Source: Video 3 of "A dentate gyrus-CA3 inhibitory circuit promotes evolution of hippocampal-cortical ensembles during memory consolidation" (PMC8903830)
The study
The authors inject a lentivirus into the dentate gyrus of adult male C57Bl6/J mice to alter how dentate granule cells recruit parvalbumin inhibitory neurons in CA3. They then record neurons in hippocampal CA1 or anterior cingulate cortex with a miniature head-mounted microscope through an implanted GRIN lens, before, during and after contextual fear conditioning.

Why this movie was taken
It is an example of the raw imaging data, from CA1 of a control mouse given the non-target virus (lenti-shNT). CA1 neurons express the calcium sensor GCaMP6f under the CaMKII promoter (brighter when calcium rises). It is a single greyscale panel showing normalized signal (dF/F), from a 6-min baseline session in a familiar cage, with no foot-shock. Recordings were made at 20 frames/s; this example was downsampled 4x in space and 2x in time. The file repeats many frames, so its frame count is not a reliable clock. No scale bar or clock is described.

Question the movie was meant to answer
What does calcium activity in individual CA1 neurons look like, in space and time, during a baseline recording in a control mouse?

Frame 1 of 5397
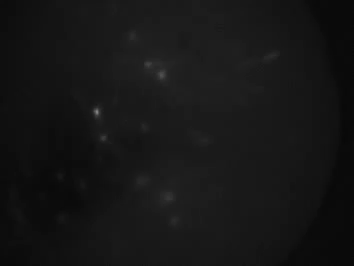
Pyramidal neurons of hippocampal CA1 are being watched through a GRIN lens in a mouse sitting in a familiar cage. They receive excitation from CA3 and entorhinal cortex, while local interneurons, including parvalbumin cells, hold most of them below threshold. When a neuron fires, especially in a burst, voltage-gated channels admit calcium, which GCaMP6f binds and reports as a rise within a fraction of a second and a slower decay, so each flash is a smoothed trace of recent spiking. The wider study asks whether granule-cell recruitment of CA3 parvalbumin inhibition alters downstream CA1 activity around fear learning. This control mouse, given non-target virus and no shock, shows the unperturbed baseline.

At this instant the network is sparsely active: about a dozen soma-like spots stand above a dim field, and only one is strongly bright, with a few moderate neighbours. Because the signal is dF/F, silent neurons disappear into the background, so the dark tissue is probably not empty. The fainter, blurred spots could be weakly active, decaying from earlier firing, or out of focus. The elongated signal near the lens edge points straight away from the lens centre, so it is probably a cell stretched by the off-axis astigmatism of the GRIN lens (PMC10838304), though a dendrite is possible. One frame cannot separate rising from falling calcium.

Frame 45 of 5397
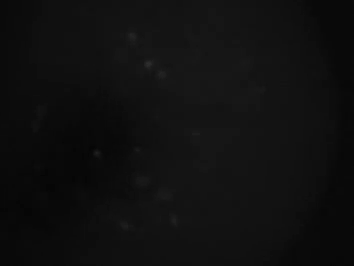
Activity has passed from one small set of CA1 pyramidal cells to another, as expected if each fires in brief bouts between longer silences. The neuron that was brightest before has lost its signal, so it was caught near the peak or already in decline; its calcium was probably being pumped out and buffered once spiking stopped. Below it, a previously silent soma brightened and is now fading, and two close neighbours flashed at about the same time. That overlap could reflect shared CA3 or entorhinal drive, but one coincidence could be chance.

The upper pair stayed lit much longer before dimming, which suggests repeated firing rather than a single burst. The elongated signal near the lens edge also faded while a similar one nearby rose and fell, so both are probably separate active cells, smeared by the lens.

The background dimmed too, so some of the final drop could be reduced neuropil activity or a field-wide brightness change. The turnover among cells came earlier and cannot be explained that way.

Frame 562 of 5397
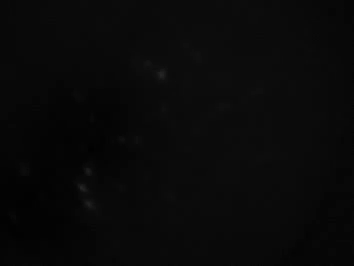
CA1 has kept firing in brief bouts with different cells taking turns, while a widely spaced set of neurons toward the far side of the lens came back together in repeated waves. Early on, a cluster of small somata and several cells toward the near lens edge lit strongly at once, then a tight knot of three or four neighbours flashed. Later the scattered outer cells, dim in between, brightened together with the background three times, and between the last two waves a pair near the lower edge gave one of the strongest signals so far. Now three neighbouring cells share a transient. The return of the same outer cells suggests a common drive to that set, perhaps CA3 or entorhinal input, though calcium at this sampling cannot show synchronous spikes.

The upper pair belongs to this outer set. It dimmed early, and one member dipped darker than its surroundings, as dF/F does when a cell is quieter than its reference level; it then lit with the later waves and is now the brighter of the two. The same neuron is therefore reused, not replaced.

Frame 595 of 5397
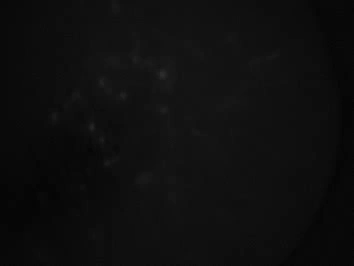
CA1 has handed activity from the three neighbouring cells to a broader, scattered group of at least eight pyramidal neurons. The trio stayed lit together, with modest fluctuation, for most of the interval and then dropped out within the last third. That shape suggests repeated spiking held their calcium up until firing stopped and GCaMP6f released it. The new group did not ignite all at once: a few somata were already faintly lit while the trio was still active, and most of the others appeared as it faded. Staggered recruitment fits a shifting mix of CA3 and entorhinal drive and local inhibition better than one shared volley, though calcium signals blur spike order.

The brighter member of the upper pair dimmed and then recovered, probably through renewed firing, while the cell below it rose more slowly.

The background also rose across the lens, from neuropil activity or a global brightness change. The trio faded against that rise, so their loss is cell-specific.

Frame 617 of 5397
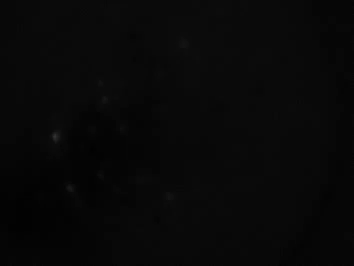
CA1 has dropped the broad, scattered group and returned to a sparse state, with a different neuron now dominating. Most of the group lost its signal early, but not in unison: the bright member of the upper pair dimmed and then nearly vanished, while one soma to its left stayed prominent longer before fading. These unequal decays suggest that some cells stopped spiking while others fired a little longer.

As they fell, three cells on the lower side of the group brightened. One kept much of its signal, another weakened, and the blurred third almost disappeared. Only afterward did the soma now brightest, near the left of the active cluster, light up. Because these rises occurred against a dimming background, they reflect cell-specific calcium entry, probably from new bursts; some of the losses may be exaggerated by the field-wide drop.

The pattern barely changes at the end, but repeated file frames mean this cannot be read as sustained firing.

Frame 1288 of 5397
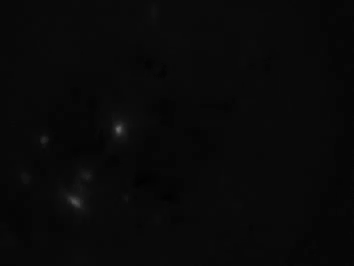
CA1 passed through a long quiet spell and then recovered with new combinations of active cells, ending with two pyramidal neurons carrying strong calcium signals. The previously dominant soma on the left did not fall silent at once; it stayed lit for several seconds beside a second soma just above it. A few others then flashed, one with thin processes that are probably its dendrites. For roughly the next half minute, assuming the file runs evenly, usually no more than one cell stood out, broken by a few brief groups. Calcium then surged in a soma within a bright halo. That cell dimmed and has fired again: it is the compact one of the two present leaders, joined by an elongated neuron nearer the lens edge. Large transients like these probably reflect bursts, which admit more calcium than isolated spikes.

During the lull, most of the scattered outer cells that had been active early on turned into patches darker than their surroundings, and several still are. Because the patches sit on the sites of those cells, they are best read as neurons below their dF/F reference level; vessels would not fit so well. The lull could mean that drive to CA1 weakened or inhibition strengthened, perhaps with a change in behaviour, but no behaviour is visible.

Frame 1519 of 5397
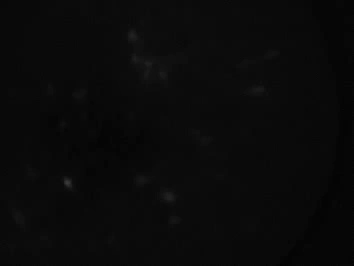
CA1 went from the two strong transients through a few small groups to an exceptionally large single-cell burst, and has now re-entered a broadly active state. The big transient came from the middle soma of a short column: it rose to more than twice the signal of the previous leaders, within a halo and short rays that are probably its own dendrites plus out-of-focus light, and took several seconds to fade. The upper soma of the column fired as the burst began, nearly vanished, then returned as the middle one faded. Neighbours can therefore share an episode yet fire separate bouts, perhaps because each receives different excitation and inhibition.

Both are now dark. As the large signal decayed, the scattered outer cells began to light, first those toward the lower side and then the upper group and the cells near the far edge, until nearly all were above background. These are the cells that were active together at the start of the recording and became dark patches in the quiet spell. Their joint return makes the patches quiet neurons, and suggests a shared drive that comes and goes for this set.

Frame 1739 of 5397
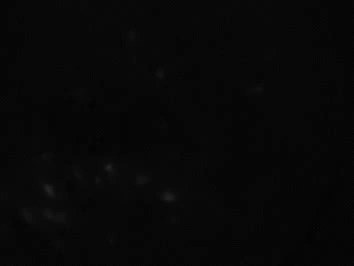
CA1 stayed in a broadly active state for nearly the whole interval: the scattered outer cells remained lit together while the leaders among them, and the compact cells beside them, kept changing. The soma dominant before faded early. In the upper pair, one member flared first and the other took over later, keeping some calcium after most neighbours had faded. A compact soma and a cell at the lower-left lens edge gave strong separate transients in between. A tight cluster of small somata followed. The two brightest neurons to its left and above now were not prominent in that cluster, so recruitment shifted among close neighbours even as the outer set persisted.

The brightest lower-right neuron, one of that set, was strong at the start, dimmed during the later episodes, and is lit again. Common drive therefore did not impose equal strength or timing on its members.

The background rose with the two later peaks of activity, which fits shared input raising neuropil calcium, but a field-wide brightness change remains possible. The background is now falling, with a small group left in the lower part of the active region.

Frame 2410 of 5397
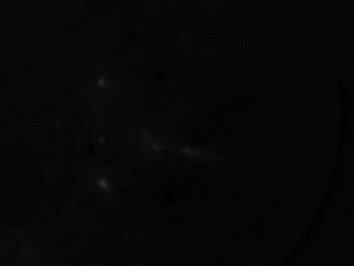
CA1 left the broadly active state, and most of the scattered outer cells are again dark patches at their old sites. Activity fell back on the compact cells. The soma that had given the very large burst fired a second one, again with a halo, rays and weaker partners, and faded over several seconds. Groups near the lower lens edge then flashed brightly, and the network thinned to near silence. Now two pyramidal neurons are strongly lit, one above the other. The lower had flashed with the first of those edge groups, fallen silent and returned, probably with another burst.

The soma of the large burst is now a dark patch, and another marks the lower-right neuron of the previous note. This strengthens the reading that such patches are active cells that have dropped below their dF/F reference level, perhaps because their own large signals raise that level.

A beaded streak, many somata long, crosses the middle of the field. It had lit at the same place shortly before and vanished between, while recognised cells kept their positions even as the lens rim changed. Intermittent calcium in a dendrite, or in aligned cells, therefore fits better than a displaced vessel.

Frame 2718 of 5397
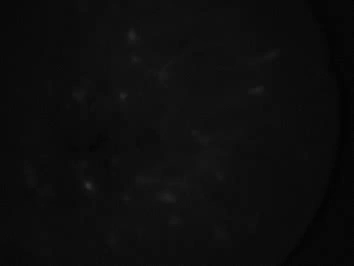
CA1 ran through a sparse relay of mostly one or a few neurons, then broke into a wide episode in which a dozen or more cells are lit at once. The earlier pair went dark as a soma between them flashed, and activity thinned until another soma to its left gave a strong, slowly fading signal. As that one faded, an upper neuron brightened sharply beside a dimmer partner, probably with a burst; both are now silent. Such handoffs fit selective drive.

The present spread is different, because it is not a new sample of cells. Nearly all the scattered outer neurons have come up together, and most were dark patches moments earlier and through nearly all of this interval. They are the set that was active at the start and in the later broad state. A shared excitatory input or relaxed inhibition that recurs for the same cells would explain this; the background rose with them, so neuropil or a field-wide brightness change probably adds to the effect.

The beaded streak vanished early and stayed absent although the cells around it kept their places. That favours transient calcium in a neurite or aligned cells.

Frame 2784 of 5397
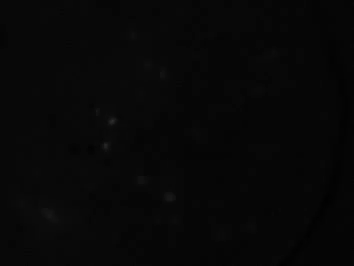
CA1 first intensified its wide episode, then narrowed it to a small group, as one set of pyramidal neurons handed over to another while a few kept firing. Many somata brightened early. Two neighbours on the lower left lit up, and a third joined them just as the background fell, so these signals are cell-specific. All three then faded together and a soma above them took over with several weak partners; later a still higher one flashed strongly, probably with a burst, and is already declining.

In contrast, the lower-right neuron stayed lit throughout, its signal slowly ebbing, and an upper neuron brightened and held before fading. Their persistence suggests renewed spiking across the episode, perhaps from stronger drive, rather than one long decay.

Thin processes appeared to meet at that upper soma as the episode built, probably dendrites sharing its calcium rise. Two dark patches remain beside active neighbours, consistent with local quiet cells, though they never lit here.

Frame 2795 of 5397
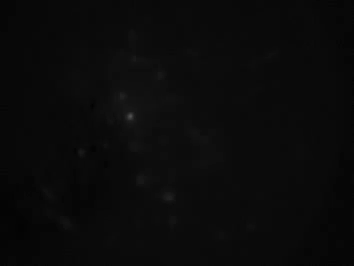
CA1 has switched its leading cells while a few neurons farther down kept firing. The strongly flashing soma, already declining, and the one below it have gone nearly dark, and a close neighbour now carries the largest calcium signal, with a weaker partner above it. The lower-right neuron and its upper-left neighbour hold their places and their signal, so tissue motion cannot explain the handover; local differences in drive or inhibition probably select which cells fire. The whole exchange appears within a few file frames and then changes little, but repeated frames leave its true speed unknown.

Another soma has lit between the two persistent dark patches. Its centre lies about one soma width from the nearer patch, which stays below background, so it is probably a neighbour and not the quiet cell waking. Near the lens edge, one elongated signal gave way to two parallel ones, again probably cells stretched by the lens. The background rose clearly across the field, but a shared rise cannot make one cell replace another.

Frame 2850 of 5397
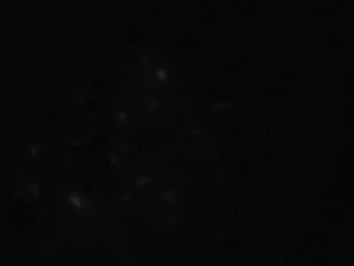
CA1 went through another wide recruitment that collapsed within a few seconds and left one upper neuron outlasting its partners. The previous leader lost most of its signal first, as nearly all the scattered outer cells brightened; adjacent upper somata then dominated. The rightmost, faintly lit at the start, rose last and highest, kept strong calcium while the others faded, and is only now waning. It probably fired longer or carried a larger calcium load, so shared recruitment did not impose a common duration. A thin process running outward from this soma while it was bright is probably a dendrite sharing its calcium rise.

The lower-right neuron and its upper-left neighbour joined the recruitment instead of simply running down: the neighbour more than doubled its signal at the peak, and both then decayed with the rest. The background rose and fell too, consistent with broad input driving neuropil as well as cells, though a field-wide change may exaggerate both phases. As it fell, a soma farther down flashed and dimmed; now an elongated lower-left cell and the former leader's close neighbour have lit, so drive to the compact cells remains selective.

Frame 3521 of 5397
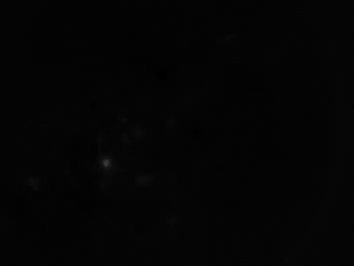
CA1 produced the strongest single-cell transient so far, went through two more broad recruitments, and is sparse again with one soma carrying most of the signal. The large transient came from the soma that had burst twice before. While the background fell to its lowest level, this cell and a close neighbour blazed almost alone, with fine processes radiating from the soma, probably its dendrites filled with calcium. It faded over about five seconds if the file runs evenly. Three such bursts from one cell, more than half a minute apart, suggest strong but infrequent drive to it, or an unusually excitable cell.

The scattered outer cells then lit together in two waves as the background recovered. The upper neuron that had outlasted its partners went from a dark patch to one of the brightest members of the second wave and is a dark patch again. This on-off cycle at one site fits a quiet neuron below its dF/F reference, not a vessel.

The present leader is a different, compact soma. It had flashed twice in the interval, each time dark again afterwards, and has returned almost alone. The cells kept their positions although the lens rim came and went, so these identities are secure.

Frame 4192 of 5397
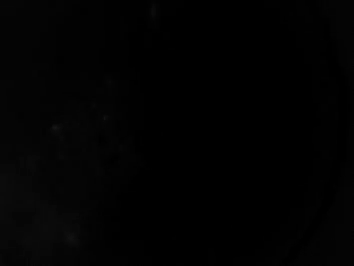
CA1 built up strong activity toward the lower-left lens edge, recruited the scattered outer set once more, and has subsided into near silence with only a few weakly lit neurons left. The earlier leader went dark as other somata and several cells near that edge fired. The edge then gave the brightest signal yet over an area many somata wide, lasting a few seconds, with a strongly lit soma beside it and a close pair deeper in. Streaks inside the glow suggest several overlapping or out-of-focus cells firing together. The same edge had lit strongly near the start, so this is probably a recurrently active group. The upper neuron's dark patch held its place, so motion cannot explain these changes.

As the edge faded, the outer cells rose together, the upper neuron among the brightest, and the beaded streak lit again along its old course. Its repeated return at one place supports a calcium-carrying dendrite or fixed row of cells.

The lull that followed probably reflects less drive or stronger inhibition, but the background has sunk to the display floor over most of the lens, which hides weak signals and dark patches alike. An elongated cell at the upper edge is faintly active, and haze at the lower left suggests weak neuropil or out-of-focus activity.

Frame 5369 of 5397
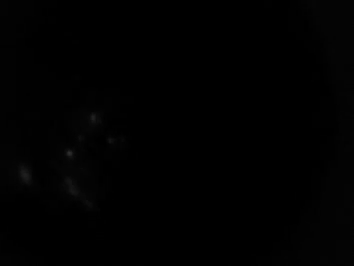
CA1 emerged from near silence through changing local groups and is now in another, so compact cells keep taking turns close to the end of the recording. A soma fired first, followed by a cluster of elongated cells near the lower-left edge, which later surged again with a strong glow. The scattered outer cells then rose together in a few weaker episodes, one of which also lit the beaded streak, so their common recruitment survives. Later groups were small: a close pair, then one strong soma with elongated partners, then two pairs, with other cells dark each time. Co-activity in one bout did not fix partnership in the next.

The present leader is a compact soma that lit shortly before, dimmed and has returned, now joined by a soma above it and an elongated cell nearer the edge. The leader and the soma above had each fired much earlier at the same places, so they are reused cells and not tissue that has shifted. Beneath them, a faint oblique chain several somata long lit with the leader and could be a dendrite or aligned cells. The outer set is silent. Because most of the lens now sits at the display floor, weak activity and dark patches would both be invisible.

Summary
CA1 neurons fire when CA3 and entorhinal excitation overcomes local inhibition; GCaMP6f reports the resulting calcium as a smoothed, delayed trace. Two patterns of activity ran side by side in this baseline. Compact, crowded cells on one side of the lens took turns in brief bouts. A widely spaced set of about eleven cells, many blurred or stretched, rose and fell together in episodes. Times below assume the file covers the six minutes evenly, which repeated frames make uncertain.

The outer set was active at the start (frame 1) and in waves over the first 37 s. It was mostly dark from about 47 s, returned for about 18 s (frames 1468–1738), went dark again, and rose in two waves near 3 min (frames 2719–2845). Further waves came at about 3 min 35 s to 3 min 41 s and 4 min 13 s to 4 min 20 s, with weaker ones later. Meanwhile one compact soma gave three very large bursts, at about 1 min 34 s, 2 min 11 s and 3 min 19 s, and cells at the lower-left edge gave the brightest broad signal at about 4 min 9 s (frame 3736). At the end (frame 5369) a small local group was active.

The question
The movie answers it well for pattern, partly for rate. In space, neurons appear as compact somata; at 92 such sites, a median of two, and at most ten, were clearly lit in a sampled frame. In time, most of their transients lasted about a second or less at half height, a few several seconds, and many cells returned at the same place. Their traces were essentially uncorrelated, apart from very close neighbours whose light overlaps. The outer cells were different: every pair was correlated (median 0.58) beyond time-shifted traces. Cells kept their positions within a pixel or two, so the turnover is not movement. The movie cannot give spike timing or the fraction of cells active, because silent cells are invisible. The background fell by over 90% and most of the lens reached the display floor by the end, so late lulls are uncertain; in the paper's other CA1 example it fell only about 30%. One control mouse also says nothing about the manipulation's effect.

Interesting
First, the outer set behaves as a co-active group, not a shifting one. Its correlation stays positive (0.37) after removing the background they share, so it is not only haze, though blurred light may contribute. A shared, state-dependent input is my guess. These could be pyramidal cells at another depth or, less likely, a few interneurons: viral CaMKII-promoter expression labelled only 3–5% of hippocampal somatostatin and parvalbumin cells (PMC10088982). Confidence is high for the co-activity and low for the cause. Track movement, record field potentials, and identify the cells afterwards by depth and markers.

Second, active cells become dark patches when quiet. All the outer cells with clear patches were bright earlier, and among compact cells those with more activity dipped lower. They probably fell below a dF/F reference raised by their own firing. I am fairly confident; raw fluorescence with a low-percentile baseline would test it.

Third, one soma burst three times, with dendrite-like rays, and was otherwise quiet. Such rare, large events could be complex bursts with dendritic calcium entry, but calcium alone cannot show it. Confidence is high for the events, low for the mechanism. Voltage imaging of the same cell would decide.

